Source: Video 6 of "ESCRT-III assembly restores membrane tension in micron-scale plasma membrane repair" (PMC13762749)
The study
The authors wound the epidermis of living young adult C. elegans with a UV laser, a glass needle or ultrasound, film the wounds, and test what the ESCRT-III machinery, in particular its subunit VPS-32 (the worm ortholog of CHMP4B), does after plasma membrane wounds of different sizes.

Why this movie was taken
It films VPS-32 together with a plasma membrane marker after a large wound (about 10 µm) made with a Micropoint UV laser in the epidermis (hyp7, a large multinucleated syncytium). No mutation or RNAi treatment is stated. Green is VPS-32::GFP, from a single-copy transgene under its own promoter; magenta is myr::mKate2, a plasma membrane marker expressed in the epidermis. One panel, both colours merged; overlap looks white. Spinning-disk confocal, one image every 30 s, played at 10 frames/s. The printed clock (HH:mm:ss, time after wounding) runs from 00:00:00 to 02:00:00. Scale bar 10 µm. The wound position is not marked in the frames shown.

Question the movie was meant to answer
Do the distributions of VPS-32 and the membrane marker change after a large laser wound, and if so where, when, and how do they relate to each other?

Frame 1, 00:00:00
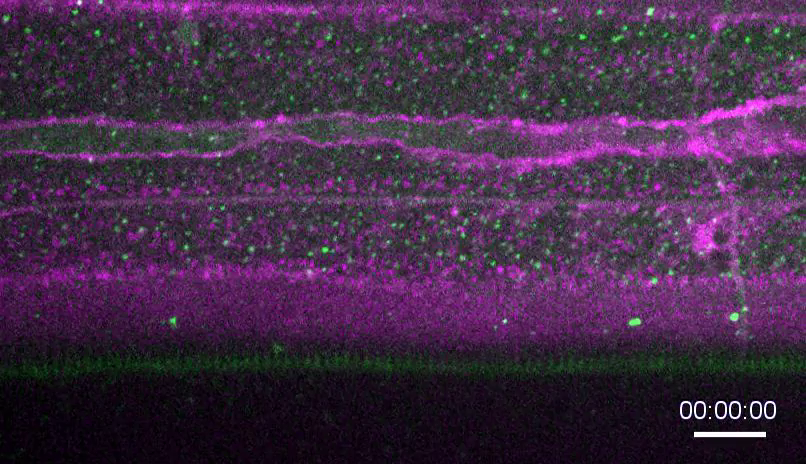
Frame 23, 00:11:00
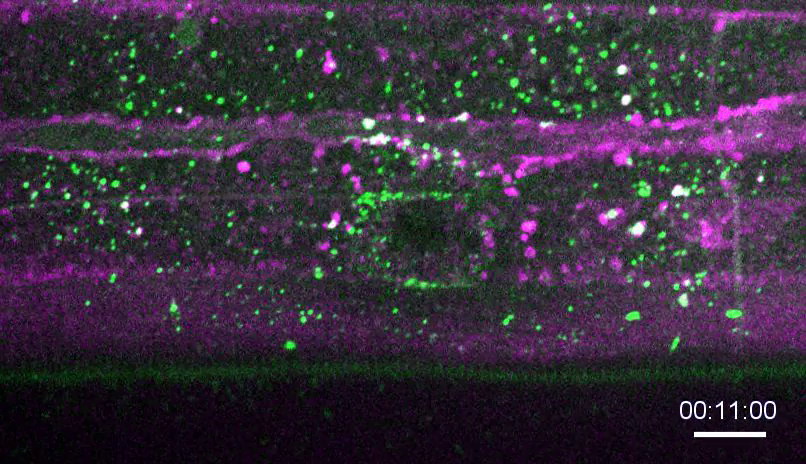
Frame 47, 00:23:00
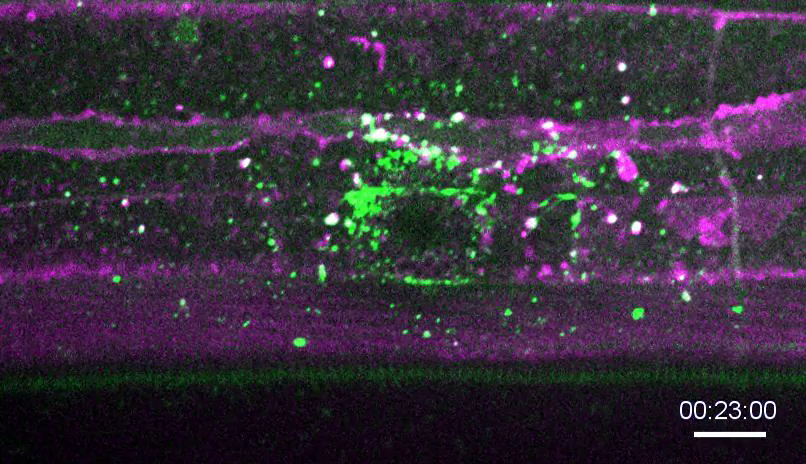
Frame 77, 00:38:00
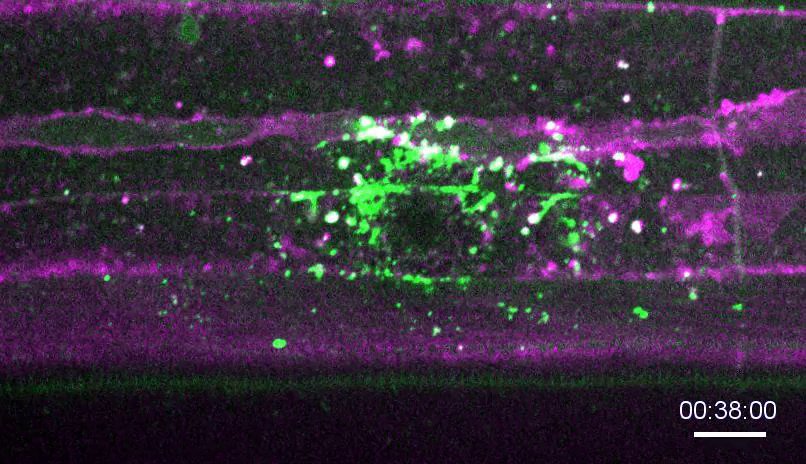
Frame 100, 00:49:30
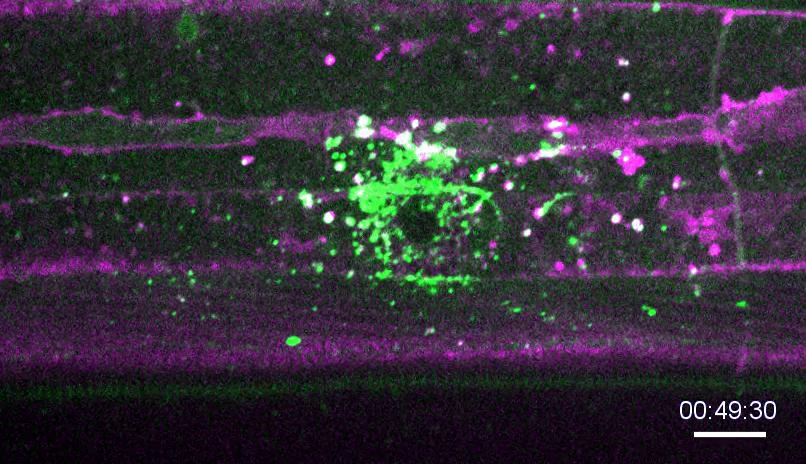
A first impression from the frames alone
VPS-32 builds an outer frame about 12 µm across, then a separate inner collar around a 5 µm centre. Seen: the early bars stay straight and about 12 µm apart. The seam-facing bar lies on a faint lengthwise marker line visible at time zero, and the muscle-facing bar lies on the hyp7/muscle-sheet boundary. A thin curved VPS-32 line partly joins them near 45-58 min, while the collar forms inside. Inference: the frame's spacing is close to the nominal wound size, so it may mark the edge of the first damage, pinned at anatomical boundaries, while the collar marks a later or deeper rim. The two may use different membranes.

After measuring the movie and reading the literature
Wound repair protein forms straight bars, then a collar
In two laser-wounded worms, the repair protein VPS-32 first gathered in lengthwise bars outside the hole in the skin cell and only 15 to 45 minutes later built up around the hole itself, while the bars stayed in place; why the bars form where they do is untested.

The pinning idea failed one of its two tests, so I state that first. In Video 6 both bars lie on structures visible before or independently of repair. In Video 2 no line above noise exists at either bar position at time zero, although that movie lacks a membrane marker. Depth was not available, so bars and collar being one folded surface is also untested.

What is seen is sound. In Video 6, VPS-32 forms a seam-side bar by 2-3 min and a muscle-side bar that is half-built at 15 min. They stay 12.3-12.85 µm apart from 10 to 52 min. A collar around the hole reaches half height near 60 min below and to the right of it, as the hole narrows from about 7.3 to 5.2 µm. The left side rises earlier, at 18-42 min, and the upper bar partly merges with the collar, so the separation is cleanest at the muscle side. Distant structures show no focus change.

Early lengthwise bars occur in 3 of 4 large wounds that could be tested: Videos 6, 2 and 3, not Video 7. The full sequence, bars first and a separate collar later, occurs in 2 of 4, both laser wounds. In Video 2 the bar is up by 7.5-9.5 min, while the rim signal is lowest at 13.5 min and half-risen near 27 min; the bars keep their distance to the cuticle ridges. A needle wound filled in without a separable collar and another made a ring without bars. The small wound shows neither.

The first reader's inference that the bars outline the first damage is weakened: the marker hole is 3.3 and then at most about 8 µm, and the bars lie outside it at unequal distances. A wider damage zone is still possible, as PIP2 is known to vanish over an area larger than the wound (PMC7043892). Thick lateral hyp7 meeting a thin sheet over muscle would make the muscle-side bar a wall seen edge-on; this is inference, as is an axon groove on the seam side.

The paper reports a circumferential assembly and linear elements but, in what I read, not this order or layout. Its figures could not be viewed, and two earlier papers from the laboratory were not available. What remains new is modest: an outer set of bars before a rim collar in two laser wounds. Z-stacks with membrane, hemidesmosome and axon markers would settle their identity.

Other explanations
(1) Bars mark the edge of a first damage zone wider than the hole, about 30% (raised after Video 2 failed the prior-line test). For: bars span only the wound columns in Video 2; a hazy green zone lies between them early; the green-dark area in Video 6 is 9-11 µm across. Against: the marker hole is 3.3 then at most about 8 µm and the bars lie outside its rim at unequal distances (Video 6 about 5.5 and 7 µm from centre, Video 2 about 6.6 and 9.3); they follow the body axis; and in Video 6 straight VPS-32 extends beyond the wound. Can combine with B. (2) Bars and collar are one curved surface cut at different depths, about 15%. The test needs z-stacks and could not be run. For: upper bar merges with the collar. Against: onsets differ by 15-45 min, no focus jump. (3) Rows of vesicles on cytoskeletal tracks, about 7%: rows start as puncta; the authors report no substantial overlap with vesicle markers. (4) Autofluorescence, about 3%: gradual build-up, and rows also form after a needle wound.

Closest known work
Nearest opened: PMC13762749 itself (same movie; circumferential assembly and linear elements). Left as new: the order, bars outside the hole before the rim collar, and their lengthwise layout. Nearest other opened: PMC7043892 (Taffoni 2020, passages): laser wounds in lateral hyp7; PIP2 vanishes over an area larger than the wound, then actin and EB1 rings form and close. Same: a wider zone and a closing ring. Different: no ESCRT and no straight bars in the passages read. PMC10176212 (passages opened): PIP2 and myr::mKate2 gather at the wound periphery; no bars in passages read. Abstracts only: PMC13374510 (CHMP2B and annexin A11 in human cells), PMC10950964 (tetraspanin and phosphatidylserine rings), PMC10010689 and PMC6952388 (hyp7 attachment to cuticle and touch axon). Meng 2020 and Wang 2022 from the same laboratory did not come up in the searches and were not read; they could already show it.

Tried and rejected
Focus jump as cause of the collar: six distant areas show no change at 40-50 min. Frame shrinking into the collar: bars hold their spacing and, in Video 2, their distance to the cuticle ridges. Pre-existing line in Video 2: looked for, not found; this went against the pinning reading. Bars in Video 7: same detector that finds them in Videos 6, 2 and 3 (along/across 1.55, 1.61 and 1.71 at best frames) gives 0.98-1.15. Lower-bar fits before 8 min and a red tracker that jumped rows at y 185-189 were not used. Upper-line fits in Videos 2 and 3 kept about half the columns in two cases, so spacings there are approximate.

